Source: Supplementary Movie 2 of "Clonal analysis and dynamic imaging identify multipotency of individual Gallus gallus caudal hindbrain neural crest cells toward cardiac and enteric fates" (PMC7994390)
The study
The authors label chick neural crest cells from two neighbouring levels of the caudal hindbrain, called cardiac (mid-otic to somite 3) and posterior vagal (next to somites 4-7), with retroviruses coding for fluorescent proteins, follow their descendants, film them in living tissue slices, and perturb signalling receptors.

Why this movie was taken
It is the posterior vagal member of a pair of live recordings, one per level. Virus was injected into the neural tube at stage HH9; about 22 h later (HH13) the embryo was sliced, cultured and imaged in transverse view. No perturbation is described for this slice. Infected cells express membrane-YFP (green), which outlines the cells; uninfected tissue is dark. Single panel. The printed clock runs from 0 to 518 min; scale bar 30 µm. The frame interval is not stated, and many frames in the file are repeats. The movie does not label dorsal and ventral.

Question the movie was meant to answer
How do individual posterior vagal neural crest cells move over time, relative to each other and to the tissue, and what happens to sister cells after a division?

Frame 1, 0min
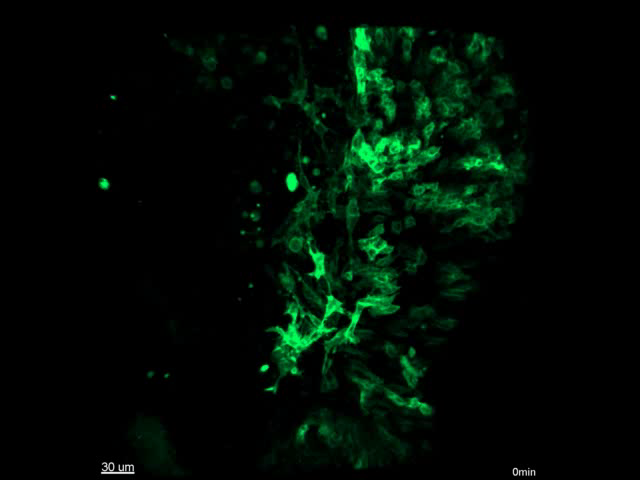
Neural crest cells arise in the dorsal neural tube, loosen from its epithelium and migrate as mesenchyme through neighbouring tissue. Other work shows that crest from next to somites 4-7 supplies much of the enteric nervous system, so these cells must travel far while reading matrix, attractive and repulsive cues, and contacts with one another. Retrovirus injected into the tube lumen infects neuroepithelium and premigratory crest alike. Because it integrates, daughters inherit membrane-YFP, which lets sister cells be followed after division.

About 22 h after infection, this slice seems to hold both populations. On one side, packed, elongated cells lie roughly parallel, which probably marks the neural tube wall. Beside them, looser stellate and spindle-shaped cells form a strand along the tissue border, as expected of crest that has already left the tube. Many extend thin processes, and several bright cells gather in a contacting, branched cluster at the strand's far end. The dark territory beyond has few labelled cells, but unlabelled tissue is invisible, so it need not be empty. One ring-outlined cell in the strand may be rounding for mitosis, while compact bright bodies may be dying cells. A still frame cannot give direction or speed, nor show whether contacts persist.

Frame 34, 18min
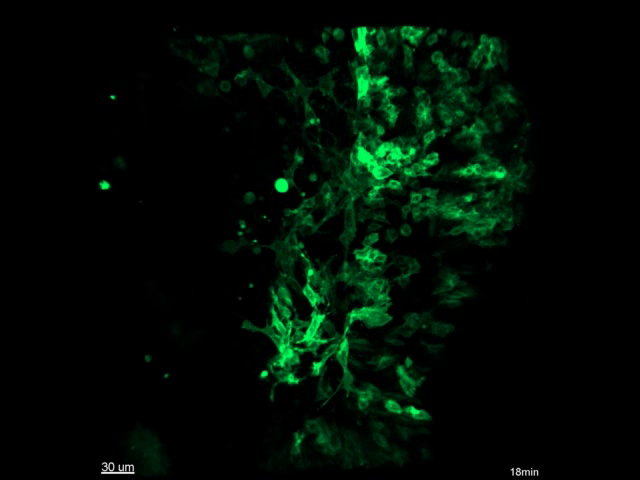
The crest cells are actively crawling and remodelling their contacts within minutes, while the packed tube cells largely keep their arrangement. The bright stellate cell midway along the strand briefly compacts, then becomes a spindle and advances toward the far cluster, roughly 20 µm beyond the slight drift of the neighbouring tube cells. Behind it stretches a beaded thread, probably a retraction fibre still adhering to matrix or a neighbour. The thin link to the cell ahead also breaks into beads, yet the two cells end close together, so losing a tether does not mean dispersing.

Cluster cells rearrange into elongated forms, and one pushes a broad-tipped process into the unlabelled territory, probably probing for cues or space. At the tube border, labelled membrane radiates processes from a narrow neck; this may be a cell leaving the epithelium, or two overlapping cells.

The ring-outlined cell is no longer distinguishable and leaves no clear daughter pair, so its suspected mitosis remains unsupported.

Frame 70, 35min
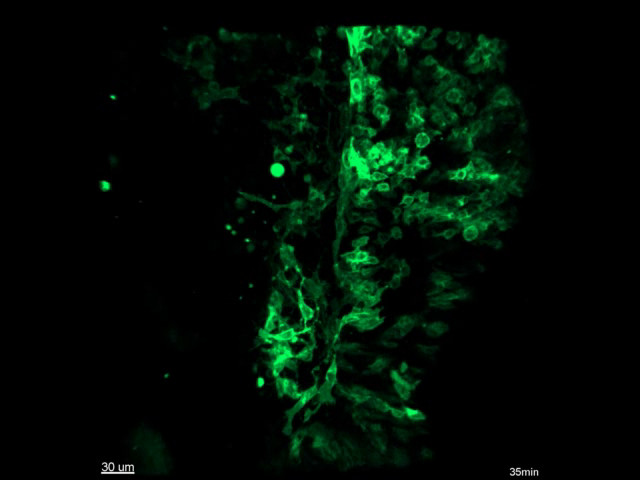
The crest cells keep advancing along the strand, but individual processes test routes that bodies do not always follow. The cluster cell's process into unlabelled territory lengthens and forks, then withdraws by 28min, so that probe did not lead its body outward. Higher in the strand, another cell holds out a new long process. Beside the tube, a spindle cell sends a broad-tipped front past the cluster, gaining roughly 25 µm in ten minutes. This is probably actin-driven protrusion gaining traction.

Contacts stretch rather than simply break: the bright cell ahead of the midway spindle swings into the cluster, trailing a beaded tether that the spindle's front still meets.

At the tube border, the broad cell stays in the wall while the processes beyond its neck shift onward, favouring two touching cells over one leaving.

Two tube cells have rounded up by 28min and stay round. They are candidates for mitosis, but neither has divided.

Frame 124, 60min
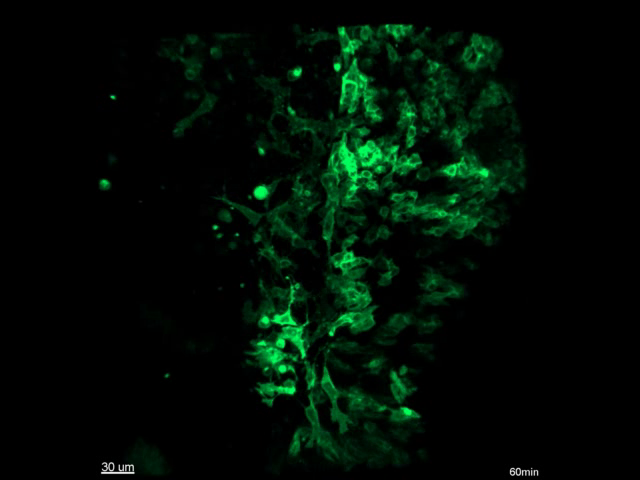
The crest cells closest to the tube are keeping to a shared path, while stray outward probes are corrected. The spindle beside the tube moves its splayed front roughly 25 µm farther along the border. Its neighbour extends a long process away from the tube around 42-46min, loses it by 49min, then lines up behind a third cell in a chain reaching back to the cluster. Contact with neighbours or matrix probably stabilises protrusions in this direction, though a repulsive cue outside would look similar.

Higher in the strand, the body does follow its probe: by 56min the cell's bulk has moved into the base of its long process, beyond the general tissue drift.

The tube-wall cell now ends in a bright, blunt tip, its link to the advancing cells reduced to beads, strengthening the two-cell reading.

Both rounded tube cells divide. One is a single ring at 35min and two touching rings by 39min; the other lengthens at 39min and is two by 42min. Each pair stays side by side in the packed tissue, as expected of proliferating tube cells rather than of crest leaving it. New compact bodies in the cluster may be dying or rounding cells.

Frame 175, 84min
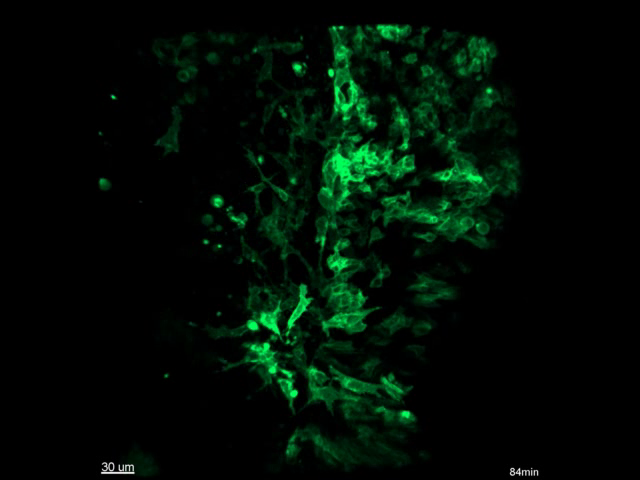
The crest cells can reverse, and their chain proves temporary. The lower of the two brightest cluster cells still trails toward the chain at 67min, then extends a new process the opposite way by 70-74min, lets go and ends as a spindle roughly 25 µm back up the strand. Beads left near its old position are probably torn membrane from broken contacts. Such a flip needs Rho-GTPase polarity to switch ends. In other crest, contact inhibition can do this, but rear tension or a local cue would also fit.

A chain cell that stretches far forward at 74min has shortened and broadened by 84min, so the 60min reading of a stably shared path was too strong. Cluster cells meanwhile send faint processes outward, and an isolated cell deep in the sparse territory crawls 20-25 µm with a splayed front.

The cell higher in the strand that followed its probe thins, then seems to collapse into a lumpy body by 84min, contracting or dying. Two adjacent round tube cells may be mitotic or newly divided; no cleavage is visible.

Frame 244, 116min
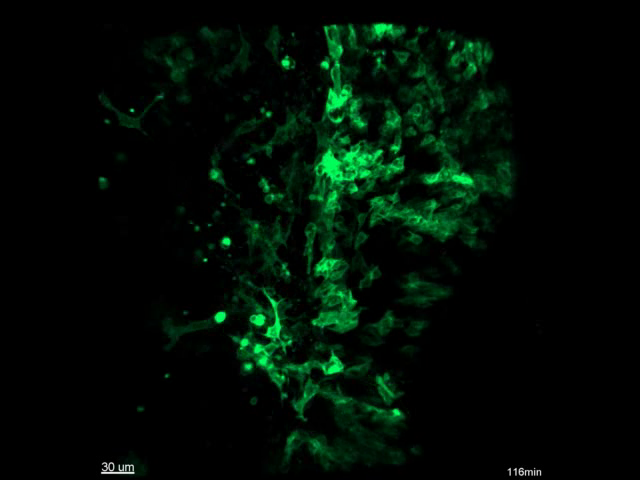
Crest cells keep advancing outward singly, while the bright spindle repeatedly changes its mind. By 88min it stretches a long process toward the tube, then shortens, settles back beside the cluster by 95-98min, spreads a broad front and ends with a forked one. The reversal noted at 84min was therefore a probe, not lasting migration; competing fronts probably win and lose Rac-driven actin assembly before adhesions mature.

By contrast, a faint cell leaves the cluster and gains roughly 30 µm outward, with a bright round body at its rear, towed or merely adjacent. The isolated outer cell travels a similar distance, then splits its front into two opposed arms.

The spindle's bright neighbour rounds by 95min and remains lobed through 116min. Blebbing death seems likelier than mitosis, since no separating daughters appear. The collapsed strand cell also remains compact, favouring death. Of the two round tube cells, the larger stays a smooth ring until 88min and is two-lobed at 91min before blending into its neighbours, so it probably divided. Near the tube, a long chain cell contracts between 112 and 116min, its tube-side end springing back into a compact body still linked toward the cluster. Sudden loss of adhesion at that end under tension would act this fast.

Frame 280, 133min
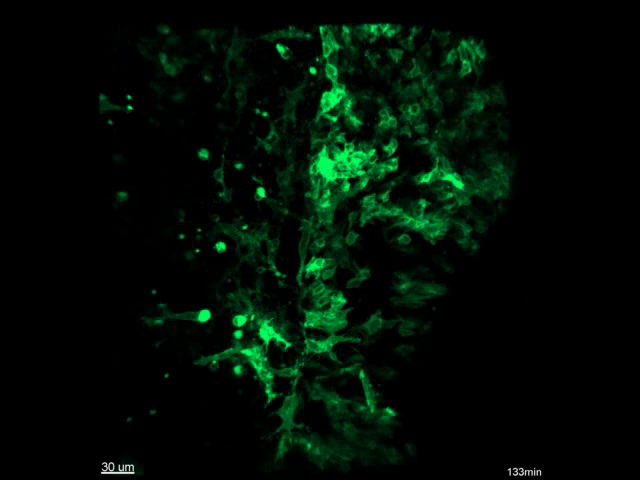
The crest cells are re-extending, and the chain is breaking up as its members move in different directions. The compact cell near the tube regrows several arms by 123-126min, puts one against the tube wall, then shifts its body there, roughly 20 µm back along the chain. Its contraction before 116min was therefore a reversible pause, not collapse. Meanwhile the cell ahead stretches onward by 119min and then thickens at its front, still trailing a thin strand; adhesion in front and delayed rear release would produce this.

The bright spindle again fails to commit: its long process bends toward the tube at 123min, withdraws, and leaves a compact, short-armed body with almost no displacement beyond drift. A cluster cell instead builds a slender outward probe into an arm about 40 µm long. The isolated outer cell loses its tube-facing arm and moves outward to the edge of view, so its opposed fronts seem resolved.

The spindle's rounded neighbour still shows no resolved daughters.

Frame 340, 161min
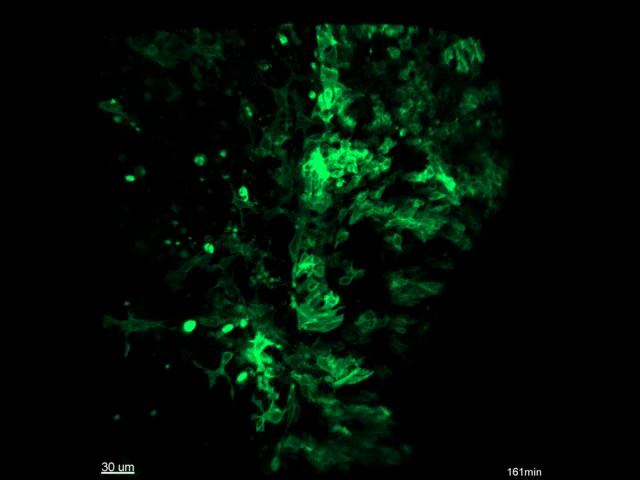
The crest cells are turning exploratory arms into individual departures from the cluster. The slender outward arm shortens by 147min, so length alone did not commit its owner. A branched cell then emerges at that site and by 161min stands apart in the unlabelled territory. It is probably the same cell, having pulled its body free after adhesions to neighbours gave way. The chain cell nearest the tube stretches along the border until 147min, then forks outward and shortens into a multi-armed cell below the cluster, another turn away from the shared path.

The bright spindle links to neighbours and reaches toward the tube, then compacts into a star without leaving. The faint leader farther out advances roughly 25 µm beyond drift while the round body behind it lags, weakening the towing idea from 116min.

At the tube wall, the many-armed cell gives way to broad, parallel profiles; realignment or a focal shift could explain this. A faint strand cell breaks into beads, possibly dying. No division is resolved.

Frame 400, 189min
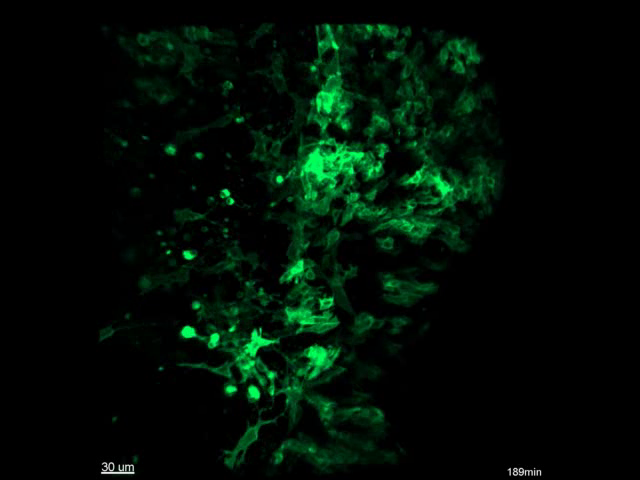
The crest cells are still separating, but one departure has already been undone. The branched cell that stood apart at 161min extends a spindle outward by 175min, then sends out a thinner process while its body settles back against the cluster; the earlier note overstated its escape. The multi-armed cell below the cluster does leave: it drops its side arms, elongates and travels roughly 30 µm away, trailing a branched, beaded thread. Narrowing Rac-driven protrusion to one front, with slow rear release, would produce this.

Farther out, the faint leader gains another 20-25 µm, leaving the round body behind and further weakening towing. Another faint cell, higher up, also outpaces the bodies around it. The bright star spreads and retargets its arms yet stays put.

A cell below the cluster rounds by 165min and remains round, dying or arrested in mitosis. Higher up, a compact body resolves into two touching rounds; fragmentation seems likelier than division unless both later spread.

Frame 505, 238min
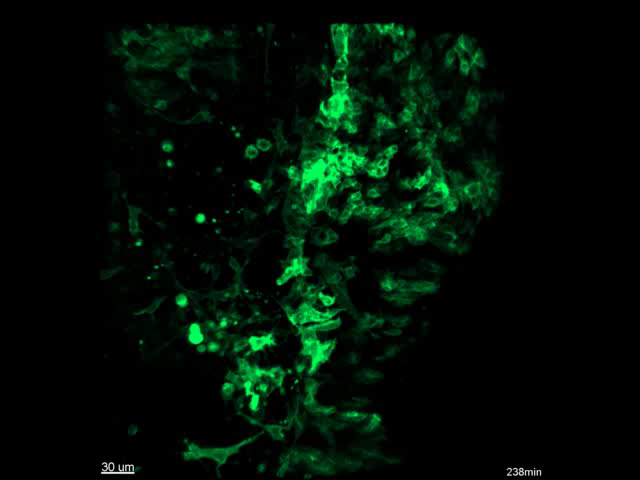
The crest cells now give their first clear division. In the outer tissue beside the bright border mass, a branched cell pulls in at 224min, is a smooth ring about 16 µm across from 228 to 235min and is two smaller rings about 12 µm apart at 238min. Mitotic rounding followed by cytokinesis within about 3.5 min explains this. The sisters have not yet spread. Near the tube, below the lower mass, another round cell is single until 231min and two-lobed at 235min, then elongated, a probable second division.

Two round bodies beside the cluster do the reverse, drifting from over 20 µm apart into contact by 196min and remaining as a lobed pair. A touching pair therefore need not be sisters; these are probably dying cells. The suspected fragments higher up never spread, breaking into smaller bodies.

Below the cluster, the departing cell advances another 30 µm or so, turning outward while keeping a long rear tether; a second cell lies along its trail, perhaps using the same matrix or contact. In contrast, the cluster cell's outward arm reaches about 60 µm at 214-221min, then withdraws by 228min. The star keeps reshaping without travelling, so protrusive activity alone does not predict migration.

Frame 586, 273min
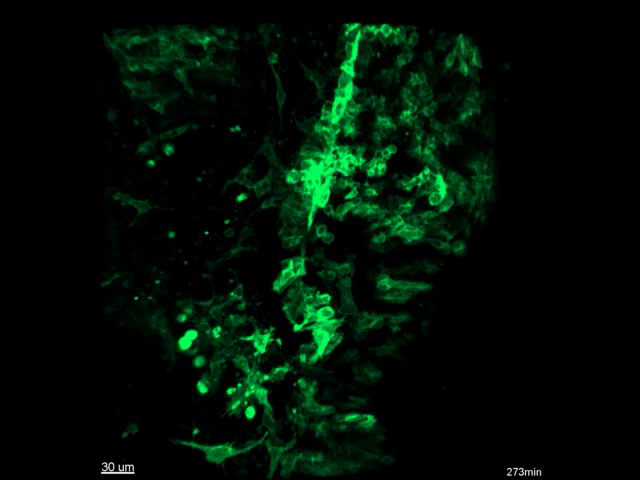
The sisters born at 238min respread at once and stay joined. By 242min each ring has become an angular cell; the outer one then sends a process outward and the inner one reaches toward the border, and they remain linked end to end through 273min. A third, faint cell that lay beside them moves away along the border as a spindle. Rapid re-adhesion would explain the respreading, while retained sister contact keeps them together for at least half an hour.

Just inside the border strand, on its tube side, an angular cell rounds by 256min, stays a single ring until 266min and is two touching rings from 270min, about 9 µm apart. That sequence fits mitotic rounding, then cytokinesis, though this cell may not be crest.

Below the cluster, the departing cell stalls: its broad front narrows to a slender process while its body stays put and its rear tether holds, probably adhesion without enough forward traction. The star hooks a long arm toward the tube by 256-263min, then retracts it. Nearby, cluster cells give way to scattered compact bodies, probably dying, and the lobed pair remains unspread.

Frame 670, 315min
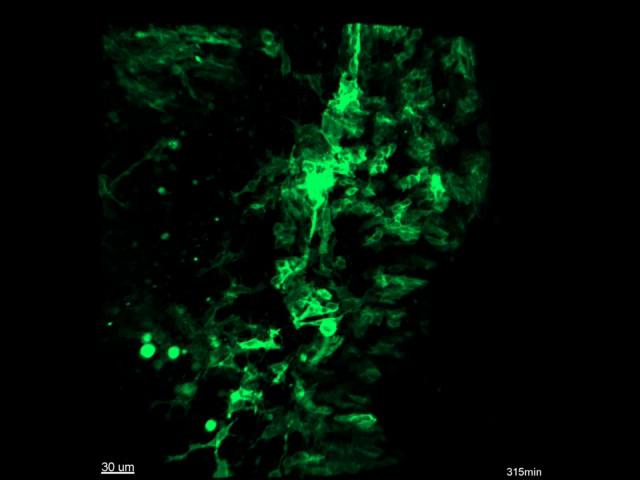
The crest cells now show division during migration. The departing cell below the cluster pulls in by 277min, is round by 280min and single until 287min, two touching lobes at 291min and respreading by 294min. A fine outward fibre persists through rounding and cleavage until about 298min. The stall noted at 273min was therefore probably preparation for mitosis rather than failed traction. By 312-315min the sister on the fibre's side stretches both outward and back toward the cluster, while the other stays linked beside it at the edge of view. A retained fibre could mark a daughter's route, but that is a guess.

Within the upright cells along the border, another cell is a ring at 287-298min and has a partition at 301min; by 305-308min two upright cells stand side by side, so this division adds cells within the sheet. The pair born near the tube at 270min stays round and touching until about 298min. A spindle between the outer band and the border rounds at 301-312min and looks paired at 315min.

In the lower border mass, a bright cell becomes a large ring, still single at 315min. The lobed pair separates to roughly 23 µm while staying round, so separation alone does not show live sisters. The star elongates toward the tube yet hardly travels.

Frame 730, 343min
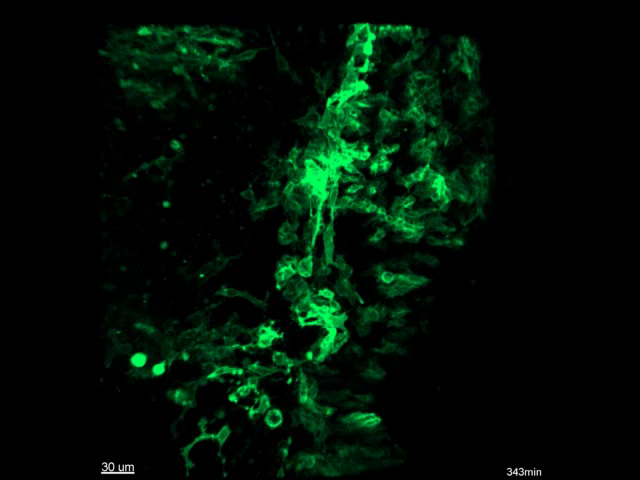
Cells around the site of the earlier division are rounding and breaking contacts. The compact multi-armed cell below the cluster arches by 322min, is ringed by beads at 329min and breaks into smaller profiles. Beside it, nearer the tube, a faint polygonal cell at 333min rounds into a hollow ring about 16 µm across by 340min. Its hollow outline, unlike the filled, dying bodies, suggests rounding for mitosis. An elongated cell on the border above the lower mass, stretched at 333min, is also round by 340min.

The bright ring in the lower border mass stays single until 326min, is two-lobed at 329min and by 340min has become two bright pieces with a dark gap between them, one joined to the mass and one elongated away from it. Mitosis is likely, although saturation and neighbouring cells hide the cleavage.

The second sister from 291min is lost at the edge of view after 322min; the other bends and shortens its outward arm. A nearby round body shrinks and breaks up, favouring death. A faint outer cell touches the border mass at 329-333min, then detaches as a spindle. The star gathers its body at its tube-facing end, gaining under 10 µm beyond drift.

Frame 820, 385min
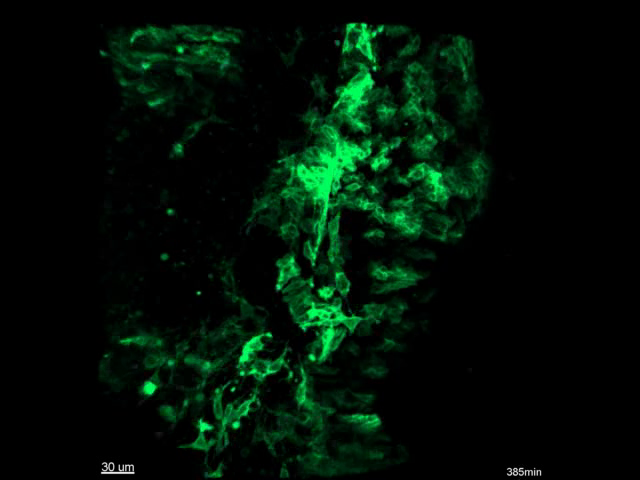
Three cells divide, and for the first time sisters visibly part. On the border above the lower mass, a cell round since 340min lengthens at 350min and is two by 354min. One sister elongates up along the border; the other flattens into the row of upright cells of the lower mass, and by 375min they lie about 25 µm apart. Cytokinesis has thus put sisters in different settings, though their crest identity is unproven.

The large ring below the cluster is single at 347min and two-lobed at 350min. By 354min both daughters are angular and side by side, then they thin among faint neighbours and cannot be followed. Beside the upper border mass, a cell rounds by 368min, stays a single ring until 375min, is two touching rings at 378min and respreads by 382-385min. Rounding need not mean mitosis, however: a small round cell between the star and the border respreads into a spindle with no resolved pair.

The forked sister from the 291min division straightens its bent arm, gains about 20 µm outward, then shortens into a triangular body. The star becomes a tube-pointing spindle without travelling toward the tube. One bright round body slides outward at 357min, smeared, and is gone by 364min, favouring a loose dead cell over a migrating one.

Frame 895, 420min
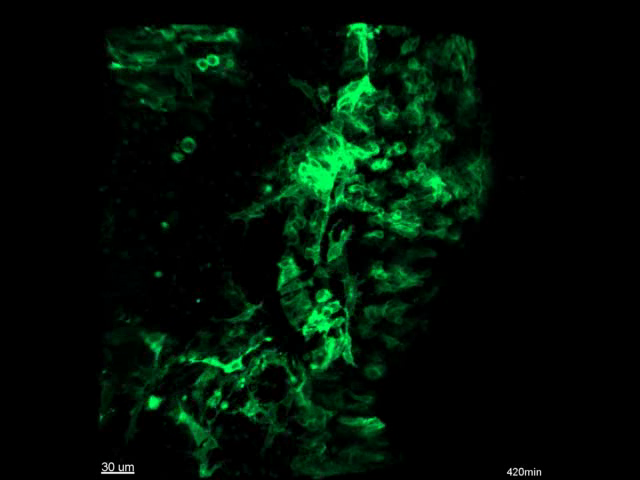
The labelled cells give two more divisions while the star reverses its polarity. In the far outer band of elongated cells, one is a single membrane ring from 410 to 417min and two touching, equal rings about 11 µm apart at 420min, which brackets cytokinesis within about 3.5 min, although the cell's crest identity is unproven. Beside the lower border mass, a cell is ringed until 403min, squares off at 406min and is two-lobed at 410min; by 413min two small bodies lie about 17 µm apart, then blend with faint neighbours.

An isolated outer cell withdraws its long process by 396-403min and is a smooth ring by 417-420min. The smaller round body touching it is no sister: a round body has stayed against this cell for more than an hour, since before it rounded. The cell is probably entering mitosis but has not divided.

The star turns its tube-pointing arm into a thin, bead-tipped tether and from 413min builds a long outward front, its body following modestly. Protrusion has probably switched ends while old adhesions persist. The upper border mass extends a long outward process; at 417min a faint thread reaches from it almost to the cells above the star, then is lost.

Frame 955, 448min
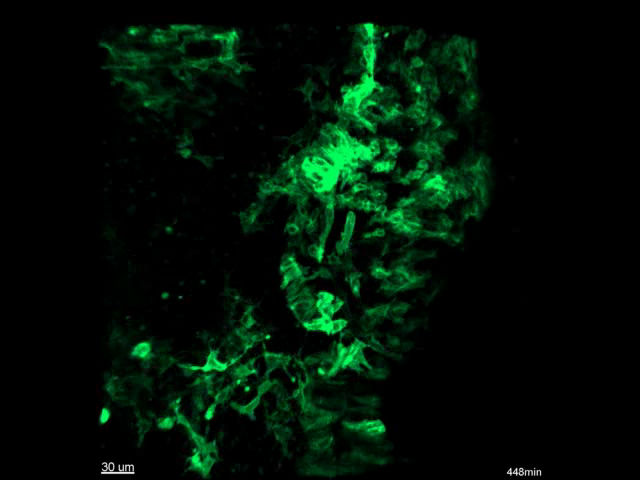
Two cells divide and their sisters head different ways. The isolated outer cell is a single ring until 424min and two lobes at 427min, beside the older round body. By 434-438min both daughters have respread; one stays with the round body while the other crawls toward the border, putting their bodies 25-30 µm apart by 448min. Beside the upper border, a stretched cell rounds at 420-424min, pinches at 427min and is two rings at 431min; one daughter elongates away along the border and the other flattens against the mass. Independent repolarisation after cytokinesis would produce this. The sisters in the far outer band lose their ring shape by 427min and merge with elongated neighbours. A triangular outer cell rounds by 438min and is still single at 448min, a candidate for mitosis.

The star at last turns an outward protrusion into outward movement: its body gains roughly 15 µm while the bead-tipped rear tether stays anchored and lengthens. Front adhesion with myosin-driven pulling of the body probably explains this.

The lower border mass splits into two groups bridged by thin strands. The upper mass's outward process shortens, then ends in a broad, lobed front still attached to it, so its departure remains unproven.

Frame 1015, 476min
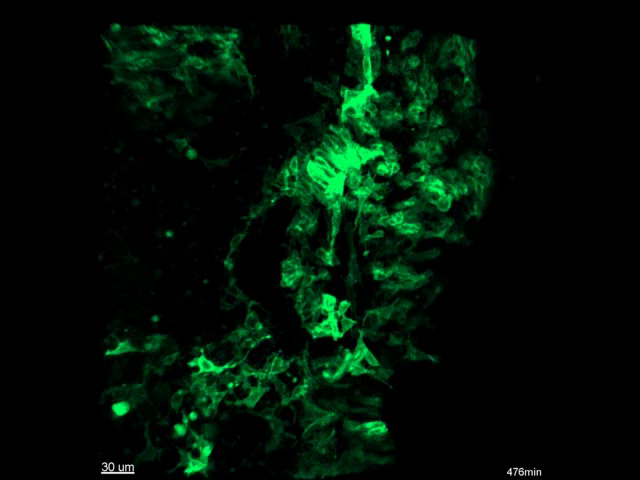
The triangular outer cell that rounded by 438min divides. It is single at 448min, two touching lobes at 452min and two respreading cells by 459min. The brighter daughter leads outward as a spindle, gaining about 20 µm, while its fainter sister trails, joined to it by a thin thread at 466-469min that may be residual sister contact or a retraction fibre. In zebrafish trunk crest, a leader's division likewise gives one daughter that leads and one that follows [PMC9214262]; whether these two differ in state is unknown. The sisters born at 427min continue to part, reaching about 40 µm.

The crest cells also link separate groups. The upper mass's outward front draws out by 462-466min as faint processes rise from the cells above the star, leaving a gap of about 20 µm. By 469min the gap has closed, and a thin, knotted line of membrane persists at 476min, so growth from both ends probably built it. Nothing is seen travelling along it.

The star retracts its outward front early, yet its body still gains about 10 µm outward; adhesive traction probably persists through other arms, and the rear tether holds. Beside the border, a blunt rod-shaped cell thins into a long strand.

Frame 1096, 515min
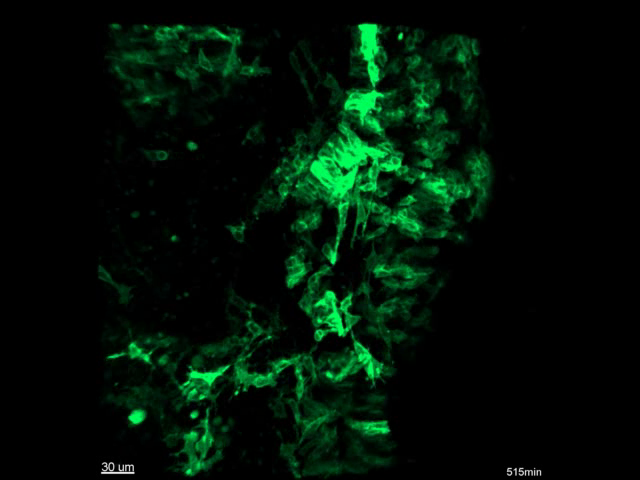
The crest cells lose their link between groups and keep repolarising instead. The knotted line from the upper mass stays continuous until about 497min, is beads by 501min and has a gap by 504min; an angular cell sits just beyond the mass, with a branched stump above the lower group. This cell probably pulled its body together as adhesions gave way, though a focal change could contribute. The bridge lasted about half an hour and carried no visible followers, which weakens the guiding-route idea.

Sisters now show two outcomes. Those born at 427min have each become a separate crawling cell, one near the older round body and one closer to the border, roughly 75 µm apart by 508min. Of those born at 452min, the outer one trades its tapering body for several arms while a thin inward process still reaches toward its fainter sister until about 490min.

The star stalls: it pushes a short outward front at 487-494min, then compacts with almost no travel beyond drift. Its rear tether persists through 501min and is thin and fragmentary by 515min, so release may finally be under way. Behind it, cells that were scattered align end to end toward the border, another possibly temporary chain. No new division is resolved.

